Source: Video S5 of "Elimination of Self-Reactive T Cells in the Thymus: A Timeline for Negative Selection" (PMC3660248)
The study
The authors expose developing mouse T cells (thymocytes) carrying the F5 T cell receptor to the peptide that receptor recognises, inside living thymic slices, and follow negative selection over the next hours by flow cytometry and two-photon imaging.

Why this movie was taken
It is part of the imaging of thymocyte death and phagocyte clearance. Purified CD4+CD8+ F5 thymocytes, double-labelled with SNARF (red, cytosolic; its loss reports loss of membrane integrity) and Hoechst (blue/cyan, nuclear; reports chromatin changes), were placed on slices from LysM-GFP mice, whose phagocytes are green. Slices received 1 nM specific peptide for 30 min, were incubated further, then imaged, mostly in the medulla. The file opens with a title card and shows selected examples as 3D views with a printed clock (apparently h:min:s after peptide). Volumes were typically scanned every 30 s. Arrowheads mark thymocytes chosen by the authors. Scale bars 5 µm.

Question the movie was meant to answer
Do the dye signals of individual thymocytes change, when, and where are those cells relative to phagocytes?

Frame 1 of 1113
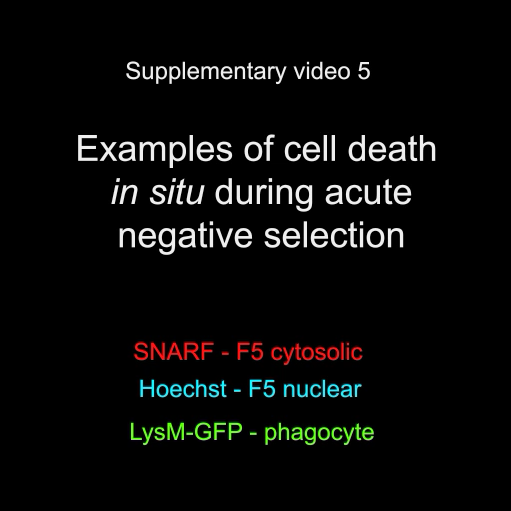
Developing T cells in the thymus are tested against self: a CD4+CD8+ thymocyte crawls through the tissue, sampling peptide-MHC on stromal and dendritic cells, and a strong T cell receptor signal can commit it to apoptosis. In thymocytes generally, such signals induce Bim and Nur77, which act on the mitochondrial Bcl-2 pathway and lead to caspase activation, chromatin condensation and exposure of phosphatidylserine, the cue by which macrophages recognise and engulf dying cells. Rapid engulfment normally keeps corpses from leaking into the tissue.

Here F5 thymocytes meet their specific peptide within a living slice, so many receive that signal at about the same time. SNARF held in the cytosol reports an intact membrane, Hoechst reports the state of the chromatin, and LysM-GFP marks the host's phagocytes, mainly macrophages and other myeloid cells. Together they can show whether a thymocyte's nucleus changes before its cytosolic dye is lost, and whether it is already touching or inside a phagocyte when that happens. SNARF loss alone would not separate leakage from degradation after uptake, or from bleaching.

No cells are shown yet: this title card only names the markers and announces "examples of cell death", so the thymocytes that follow were chosen for dying and cannot tell us how common death is.

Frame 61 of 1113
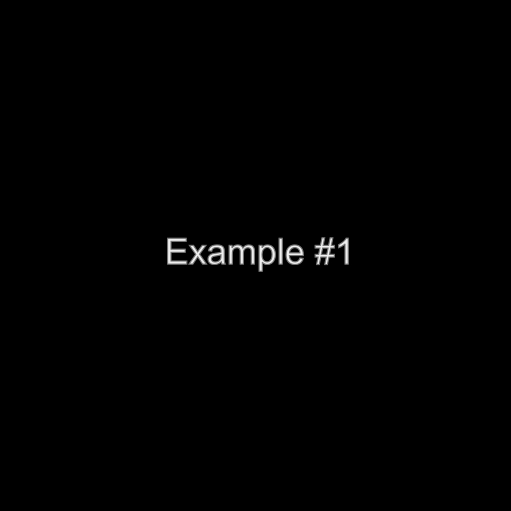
No thymocyte or phagocyte has appeared yet: the movie has only moved to a card introducing the first example, so this interval says nothing about the state of the F5 cells or how long they have had their peptide. The printed clock, once it appears, will place the first thymocyte relative to peptide exposure.

What to look for in that cell is the order of events. If it dies by apoptosis and is cleared efficiently, its Hoechst-stained nucleus should shrink and condense while SNARF is still held in the cytosol, and a LysM-GFP phagocyte should already be touching or surrounding it when SNARF falls. If SNARF disappears from a thymocyte lying free of any phagocyte, membrane rupture before uptake becomes more likely, although a phagocyte with little or no GFP could go unseen.

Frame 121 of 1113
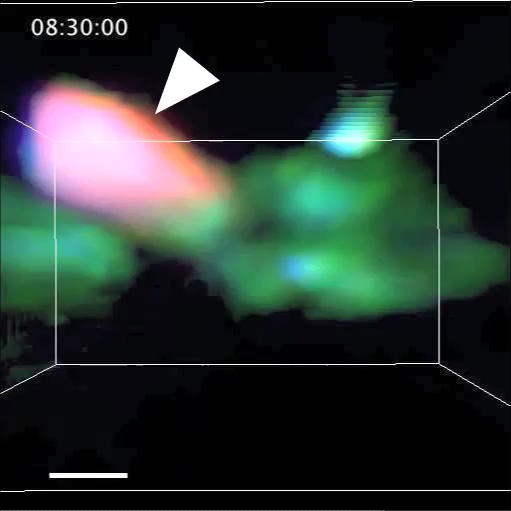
The arrowed F5 thymocyte is still intact about eight and a half hours after peptide, going by the printed clock. It holds bright SNARF throughout its body, so its membrane has not leaked, and the Hoechst signal overlaps SNARF broadly rather than forming a small condensed spot. Its elongated shape, roughly twice as long as wide, is typical of a crawling thymocyte, though one time point cannot show movement. If this cell is already committed to death, its membrane and nucleus do not yet show it.

A large LysM-GFP phagocyte lies against one end of the thymocyte, and GFP overlaps that tip; another lies just beneath it. This is contact or close apposition, not clear engulfment. Contact before visible death could mean that the phagocyte presents the peptide, or that it already senses early death signals. Small Hoechst-bright, SNARF-poor spots within the larger phagocyte are probably remnants of thymocytes eaten earlier, although autofluorescence or dye taken up by the phagocyte is possible.

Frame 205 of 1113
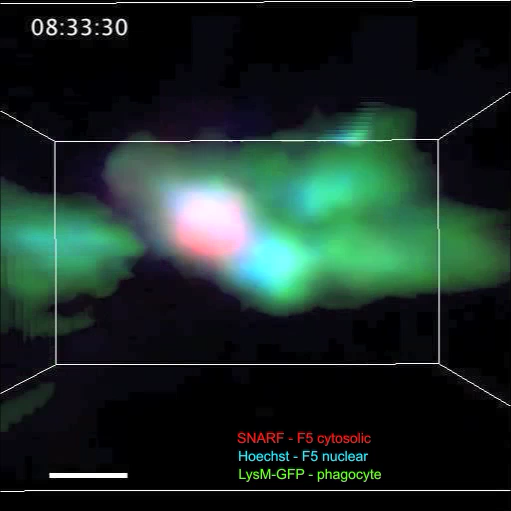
The phagocyte appears to be taking up the thymocyte while it still holds SNARF. The thymocyte first rounds up within a minute, with SNARF still bright, then elongates again toward the larger phagocyte. GFP spreads along its flanks from about 8:31:30. After 8:32 the change is fast: the thymocyte's far end dims, and by 8:33:30 its bright SNARF and Hoechst lie in a compact body about 5 µm across, within or pressed into the phagocyte. A faint GFP-containing sleeve trails behind, probably phagocyte membrane wrapping around it.

Strong SNARF in the compact body argues against full membrane rupture before uptake, although the dim far end may mean some dye was lost. Shrinkage together with concentrated Hoechst suggests apoptotic condensation, but compression during engulfment could look similar. The Hoechst-bright, SNARF-poor spot beside it emerges at the leading tip from about 8:32; it may be a nuclear fragment of this cell or one of the phagocyte's earlier remnants.

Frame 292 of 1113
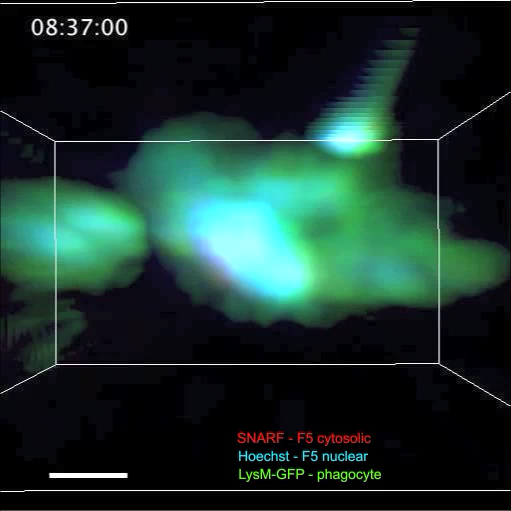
The thymocyte loses its cytosolic dye as the phagocyte closes around it. SNARF still fills much of the compact body at 8:34:00, shrinks to a small patch on one side by 8:34:30, and leaves only a faint rim from about 8:35:00. Over the same minute or so GFP spreads around the thymocyte's outer end and flanks, and by 8:37:00 surrounds it. Dye loss therefore happens during or just after uptake, although this time resolution cannot show whether the phagosome had already sealed.

Hoechst stays bright or brightens, so the nuclear material remains while the cytosol empties. Such a fast, selective fall suggests that the thymocyte's membrane became permeable, probably within the phagocyte; bleaching seems less likely. SNARF is also pH-sensitive, so acid entering a leaky corpse could contribute. The adjacent Hoechst spot now merges with the body, which still does not settle whether it was a fragment of this nucleus or an older remnant.

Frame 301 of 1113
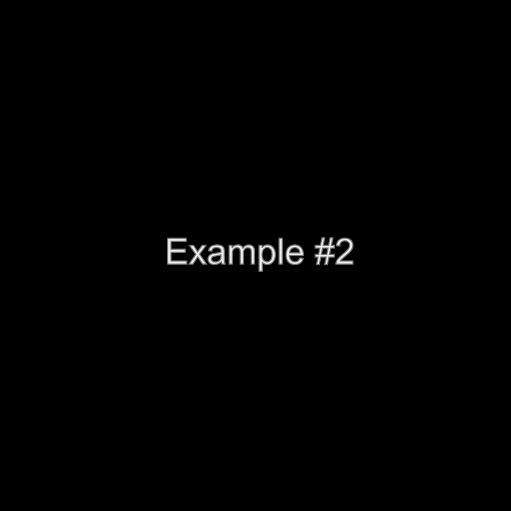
The first thymocyte's record ends at 8:37:00 with its Hoechst-bright nuclear material enclosed by LysM-GFP signal and almost no SNARF left; the card for a second example replaces it, so no further step in that cell's death is shown. Digestion of the corpse remains unseen. In macrophages generally, phagosomes acidify and fuse with lysosomes over minutes to hours, and DNase II then breaks down the engulfed DNA, so persisting Hoechst only minutes after dye loss fits an early stage of clearance.

The first cell gave one sequence: phagocyte contact while SNARF was bright, then compaction and wrapping, then SNARF loss. The second example can test whether that order recurs. The useful comparison is whether its nucleus condenses before a phagocyte touches it, which would point to death beginning independently of uptake, or only once contact is made, which would leave open a contribution from the phagocyte.

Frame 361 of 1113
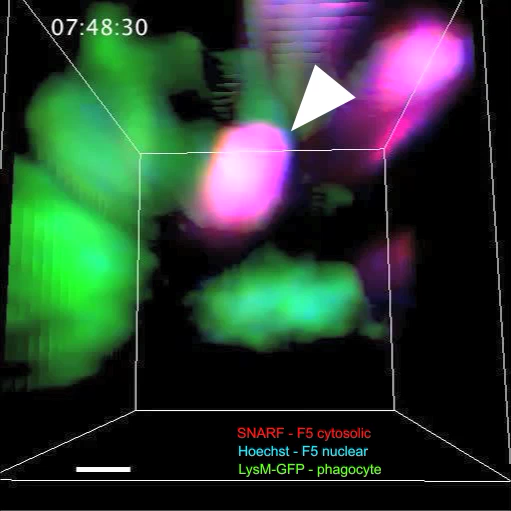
The second arrowed F5 thymocyte still has an intact membrane at 7:48:30 after peptide, about 40 minutes earlier on the clock than the first example. It holds bright SNARF throughout a plump oval body roughly 7 by 10 µm, and Hoechst overlaps that signal broadly, with no separate condensed spot. The nucleus therefore gives no clear sign of death yet, although near-saturated signal could hide early chromatin changes.

This thymocyte is also already beside phagocytes: dimmer LysM-GFP processes reach its flank and upper end, while the phagocyte below remains separated by a gap. GFP does not surround the cell, so this is apposition at most, and overlap in depth could exaggerate it. As in the first example, proximity precedes visible death, but phagocytes are so dense here that chance contact is likely. A neighbouring unmarked thymocyte also keeps bright SNARF, with a dimmer trailing extension suggestive of a crawling cell. Blue-green patches within the phagocytes may be older Hoechst-labelled remains or autofluorescence.

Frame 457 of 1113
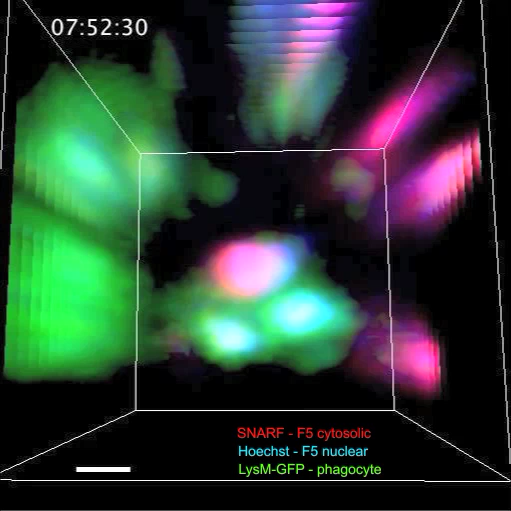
The phagocyte below, at first separated by a gap, captures this thymocyte while its membrane still holds SNARF. At 7:49:30 a thin LysM-GFP process reaches up along the thymocyte's flank. At 7:49:30 and 7:50:00 a small body bright in SNARF and Hoechst, about 5 by 3.5 µm, abuts the thymocyte's far end; it is gone at 7:50:30, when the thymocyte looks largest. It may be a protrusion that was drawn back in or another thymocyte now overlapping in depth. From 7:51:00 the thymocyte shrinks steadily, and by 7:52:00 a compact body about 6 µm across, less than half the area seen at 7:48:30, has moved some 8 µm to sit on or partly within the phagocyte. The process shortens as the cell approaches, so the phagocyte is probably reeling it in with actin-driven membrane, though the thymocyte could have contributed by crawling.

Contact again precedes visible shrinkage, as in the first example, but an earlier "eat-me" signal such as phosphatidylserine would be invisible here. Hoechst lies slightly offset from SNARF, perhaps from motion between channels, so condensation remains uncertain.

The phagocyte's Hoechst-bright material, now resolved as two bodies, was present before this capture and probably represents earlier meals.

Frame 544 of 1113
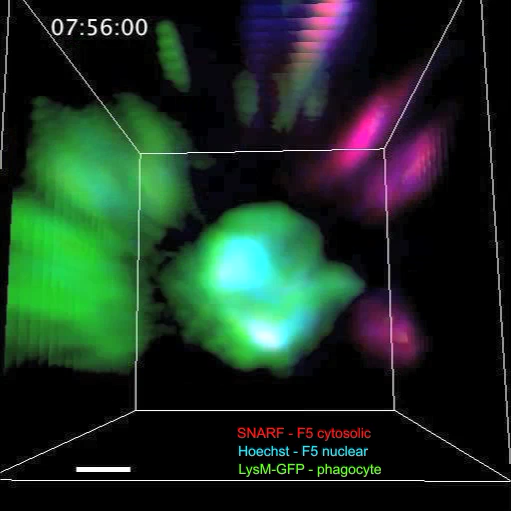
The phagocyte encloses the second thymocyte, which then loses its cytosolic dye. SNARF is bright at 7:53:00. At 7:53:30 and 7:54:00 the thymocyte, bulging from the phagocyte's upper edge, dims in Hoechst as well as SNARF. Neighbouring cells and the phagocyte's older Hoechst bodies are also dimmer at 7:54:00, so this dip probably reflects depth more than leakage. LysM-GFP meanwhile comes up along the thymocyte's outer side. At 7:54:30 the cell is bright again, with SNARF strongest at one end, yet by 7:55:00 its SNARF has fallen to the level of the older remains while Hoechst stays bright.

The clear loss therefore falls within about half a minute, after GFP has begun to cover the cell and before it closes into a complete envelope by 7:56:00. A slender neighbour that stays SNARF-bright makes bleaching unlikely. As in the first example, capture precedes membrane failure, which leaves open whether the phagocyte contributes to it.

A Hoechst-bright body remains at the thymocyte's position through this sequence, although faint at 7:55:30, so it is probably the cell's nucleus. The older bodies shift nearby, and condensation cannot be judged.

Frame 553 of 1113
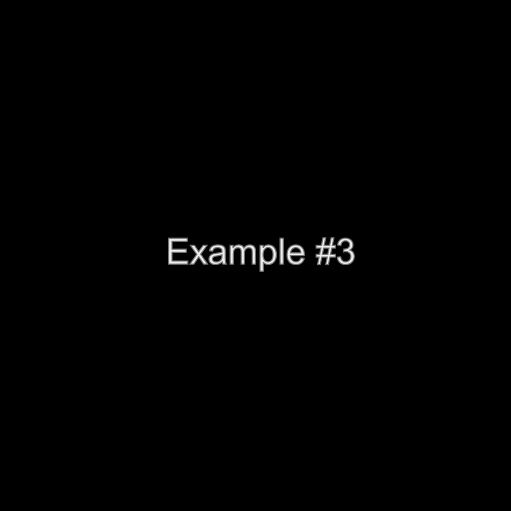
The second thymocyte's record ends with its probable nucleus enclosed by LysM-GFP signal and almost no SNARF left. The card for a third example replaces it, so no further step in death or digestion is visible.

The two examples share an order: phagocyte contact while SNARF was bright, then shrinkage and capture, then SNARF loss about three and a half and five and a half minutes after the first clear GFP extension along the thymocyte. In thymic slices given Fas ligand, thymocytes as a population expose phosphatidylserine an hour or more before membrane integrity begins to fail [PMC7609743], so an apoptotic membrane need not fail at once. Such quick dye loss after capture therefore hints that the phagocyte hastens membrane failure, perhaps through phagosomal damage; in slices, blocking phosphatidylserine recognition does spare self-reactive thymocytes [PMC6957271]. A thymocyte already far along in apoptosis could behave similarly.

Two chosen cells cannot establish a rule. A third thymocyte that condensed its nucleus or lost SNARF while clear of any phagocyte would weaken this idea; repeated contact before shrinkage would support it.

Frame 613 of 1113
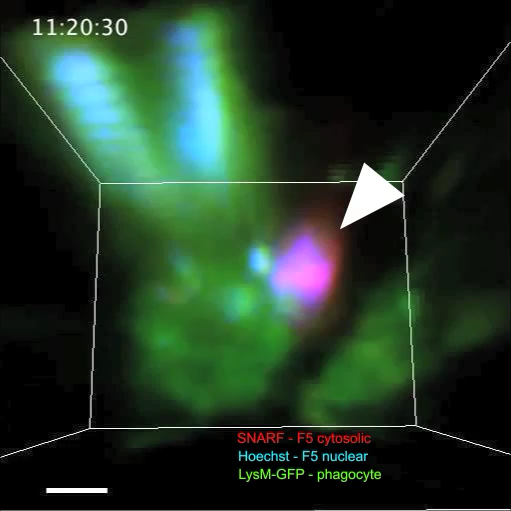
The third arrowed F5 thymocyte still holds bright SNARF at 11:20:30, almost three hours later after peptide than the first example, so its membrane remains largely intact. It is already small, with a bright core about 5 by 6–7 µm, and Hoechst fills that core while a thin SNARF-rich rim shows on the side away from the phagocyte. This cell may have begun to shrink before the record starts, but thymocytes are naturally small and nearly all nucleus, so condensation cannot be claimed.

The thymocyte lies against the flank of a large LysM-GFP phagocyte without being surrounded, so contact again comes before dye loss. Whether it preceded any shrinkage cannot be judged here. That phagocyte region contains several Hoechst-bright, SNARF-poor bodies, the largest drawn into columns by the depth rendering. They probably mark earlier meals, which would suit an active clearing cell, though autofluorescence remains possible. The small spot touching the thymocyte could instead be a fragment of it.

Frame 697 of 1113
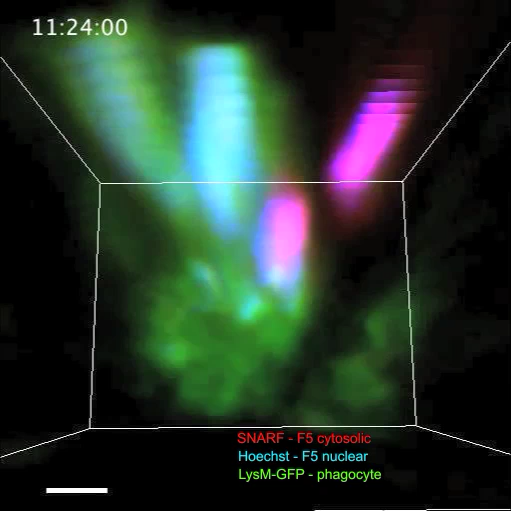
The third thymocyte keeps its membrane intact and changes shape repeatedly while staying attached to the phagocyte. SNARF remains bright through 11:24:00. The cell stretches by 11:22:00 and bends at 11:22:30 into a narrow-waisted form, its Hoechst-rich, SNARF-poor end against the phagocyte and its SNARF-rich end pointing away. By 11:23:30 it is round again, about 5–6 µm across. This reversibility argues against one-way apoptotic collapse and weakens my suggestion that it had begun shrinking. It may be crawling while tethered, or the phagocyte may be pulling on it; apoptotic contractions are also possible.

At 11:24:00 it lengthens again, though depth rendering probably exaggerates this. LysM-GFP overlaps its lower end, perhaps an early phagocytic cup, but does not enclose it. Contact has now lasted at least three and a half minutes without dye loss, so touching a phagocyte does not by itself promptly breach the membrane. Another SNARF-bright thymocyte appears nearby, clear of this phagocyte, probably having migrated in.

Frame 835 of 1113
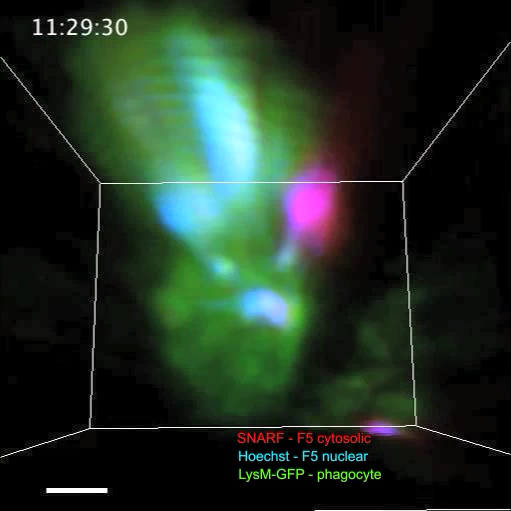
The third thymocyte apparently sheds a fragment, and the phagocyte then takes up the rest while it still holds SNARF. By 11:26:30 the thymocyte lies clear of the phagocyte, so the suspected early cup did not become engulfment. One end now bulges as a small SNARF-rich bleb. At 11:27:00 the cell stretches to more than 8 µm, its other end back at the phagocyte's edge; by 11:27:30 the two parts have separated, and the bleb, 2–3 µm across, moves away. The bleb carries Hoechst as well as SNARF. This looks like apoptotic fragmentation, probably driven by actomyosin contraction, though the small body could be another cell passing.

SNARF over the Hoechst-rich part dims by roughly a quarter at 11:27:30, perhaps through stretching, dye leaving with the bleb, or an early leak. At 11:28:00 this remnant overlaps the phagocyte's GFP and is again strongly SNARF-bright at its core. SNARF then fluctuates and falls clearly only between 11:29:00 and 11:29:30, inside the GFP outline, while Hoechst persists. Most of the dye loss therefore again follows capture, in keeping with the idea that capture hastens membrane failure. A neighbouring thymocyte stays SNARF-bright, arguing against bleaching.

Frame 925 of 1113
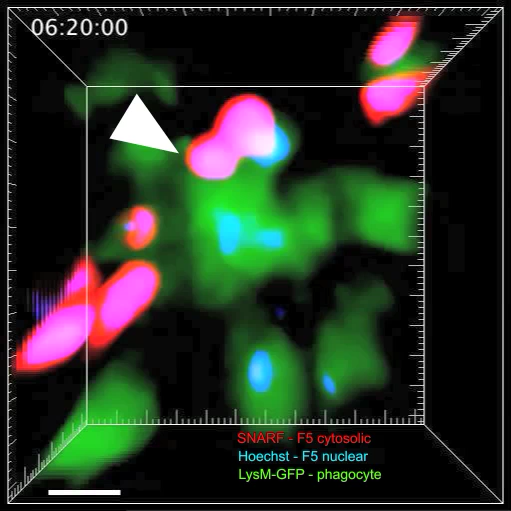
The phagocyte keeps hold of the third thymocyte's remnant while the last of its cytosolic dye goes. By 11:30:00 SNARF over the small Hoechst-bright body has fallen to about the level of the phagocyte's older remains, and it is no higher at 11:30:30, when the record ends. Hoechst, dimmer in nearby bodies too at 11:30:00, is bright again by then, so there is no evidence of DNA digestion.

The fourth example begins at 6:20:00, the earliest time shown so far. The arrowed F5 thymocyte still retains SNARF, so its membrane is largely intact. It rests against a LysM-GFP phagocyte without being enclosed, so proximity again precedes dye loss. It forms one of two lobes, together about 7–8 µm long. A companion movie of this field tracks it over roughly the preceding quarter of an hour as a separate cell that left another phagocyte's edge and met a second thymocyte here, so the lobes are almost certainly two touching cells. The Hoechst-bright, SNARF-poor body at the far lobe has faint GFP around it, which favours remains held by a phagocyte. Similar Hoechst bodies within several phagocytes suggest clearance was already under way by this time.

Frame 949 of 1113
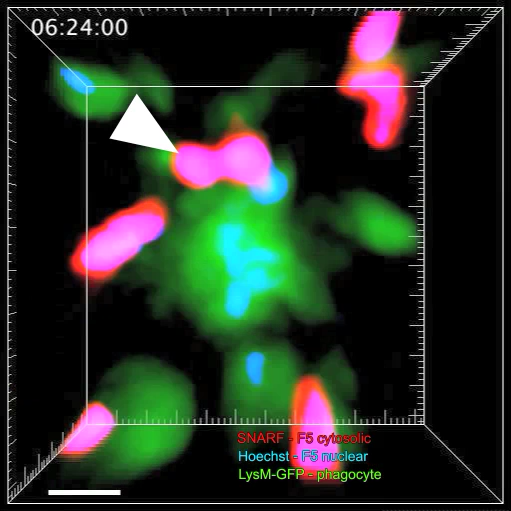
The marked thymocyte and its partner keep their membranes intact for these four minutes while staying in contact with the phagocyte. SNARF remains bright in both, and a narrower waist joins them at all three time points. The larger one becomes rounder and more compact by 6:24:00, so the two are now nearly equal. Two cells pressed together would give this lasting dumbbell shape, and Hoechst fills both, as expected if each has its own nucleus. Nearby SNARF-bright thymocytes change position and shape much more, as migrating cells would, so the marked one is probably held or has slowed.

The small Hoechst-bright, SNARF-poor body stays attached to the partner as its angle shifts, making a chance overlap less likely. It probably belongs to the phagocyte's earlier meals, although a nuclear fragment is not excluded. Hoechst material inside the phagocyte spreads into several bodies, probably older meals rearranging, since no capture is seen.

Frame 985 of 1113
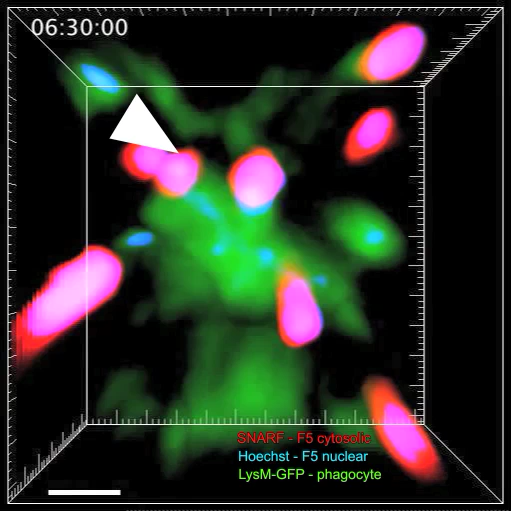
The marked thymocyte comes away from its partner between 6:26:00 and 6:28:00, both still SNARF-bright and Hoechst-positive, as expected of two cells that were only touching. Neither has visibly lost membrane integrity after about ten minutes near the phagocyte. The partner, with the Hoechst-bright, SNARF-poor body beneath it, stays put; the marked cell looks smaller, under 3 µm across, at 6:28:00, then touches another SNARF-bright body at 6:30:00.

A small unmarked thymocyte on the phagocyte's flank is much smaller and dimmer at 6:28:00 and gone from there by 6:30:00, leaving a Hoechst spot ringed by faint GFP. A similar spot lay at that place at 6:20:00 and 6:22:00, so it is probably an older meal uncovered. The thymocyte may have moved about 5 µm to become the marked cell's new neighbour, although rapid dye loss and uptake are not excluded. On the opposite flank a larger SNARF-bright thymocyte, about 5 µm long, appears over the phagocyte at 6:28:00 and shifts outward by 6:30:00 without losing SNARF. Inside the phagocyte, Hoechst becomes sparser and fainter, from rearrangement, depth change or possibly digestion.

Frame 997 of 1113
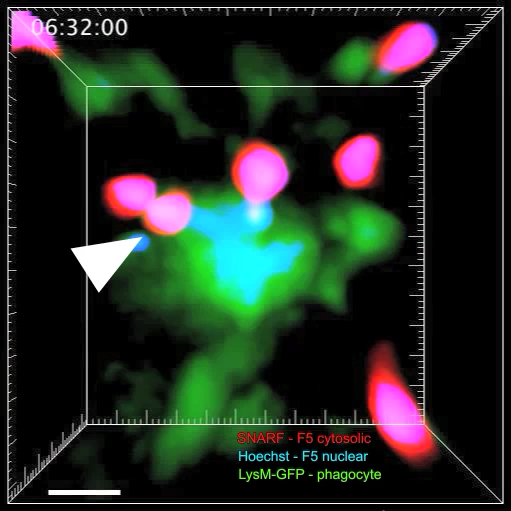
The marked thymocyte keeps its membrane intact as it moves with its new SNARF-bright neighbour about 3 µm along the phagocyte's edge. At 6:32:00 it is a compact body, about 3 µm across, still SNARF-bright and Hoechst-filled. LysM-GFP lies beside and beneath it without enclosing it. Small, round and slow-moving, it may be shrinking by apoptosis, but a tethered living cell would look similar.

Inside the phagocyte, scattered Hoechst spots give way to a bright, connected mass, one arm of which reaches the marked thymocyte. Its return weakens my suggestion that earlier fading might reflect digestion; older remains probably shifted in depth as the phagocyte reshaped. A fresh meal is possible, since a SNARF-bright thymocyte on the phagocyte's opposite flank disappears, but no uptake was seen and it may have crawled away, as another elongated thymocyte nearby probably did. The original partner, left behind when the pair separated, also stays SNARF-bright, with the Hoechst-bright, SNARF-poor body still beneath it.

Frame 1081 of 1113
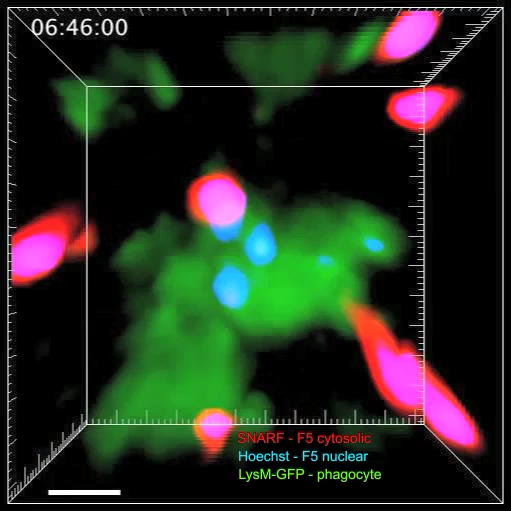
The phagocyte takes up the marked fourth thymocyte, which then loses its cytosolic dye. At 6:34:00 the thymocyte is still SNARF-bright at the phagocyte's edge. By 6:36:00 a body that is almost certainly the same cell, and is followed as such in the companion movie, lies inside the LysM-GFP outline, its SNARF already paler around strong Hoechst, and by 6:38:00 only Hoechst remains. At least 14 minutes beside the phagocyte thus end in uptake and membrane failure within about four minutes, supporting the order seen in the first three examples. Two-minute sampling cannot show whether leakage began just before enclosure.

The neighbour it had travelled with remains SNARF-bright outside and joins the original partner by 6:40:00; the two are no longer distinguishable at 6:44:00. Outcome therefore probably depends on the thymocyte's own state, not simply on phagocyte contact.

By 6:46:00 the phagocyte has spread and its Hoechst mass is reduced to two compact bodies and small spots. Digestion is possible, but redistribution or a depth shift would look similar. Elongated, SNARF-bright thymocytes nearby appear to be migrating, one touching the phagocyte with a thin extension.

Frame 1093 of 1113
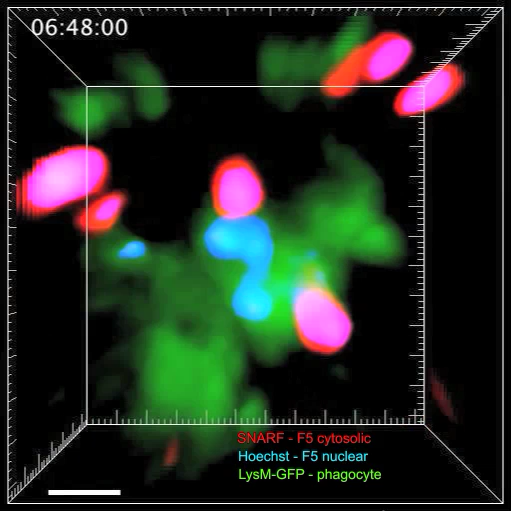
The phagocyte keeps reshaping around its earlier meals while a new thymocyte comes against its flank. The Hoechst bodies that looked separate and reduced at 6:46:00 form a larger, connected chain by 6:48:00. That weakens my suggestion of digestion: the remains probably shifted in depth or moved together within the phagocyte, and the marked thymocyte's nucleus can no longer be singled out.

The newcomer is probably one of the elongated thymocytes that was touching the phagocyte by a thin extension. It now lies some 6 µm closer and is plumper, with its tip overlapping GFP, but it stays SNARF-bright and is not enclosed. It may have crawled in or been pulled, as in the second capture; a stop during normal migration is equally possible.

The surviving partner, or its indistinguishable neighbour, also stays SNARF-bright beside the remains. Contact with an actively clearing phagocyte therefore still does not guarantee rapid dye loss.

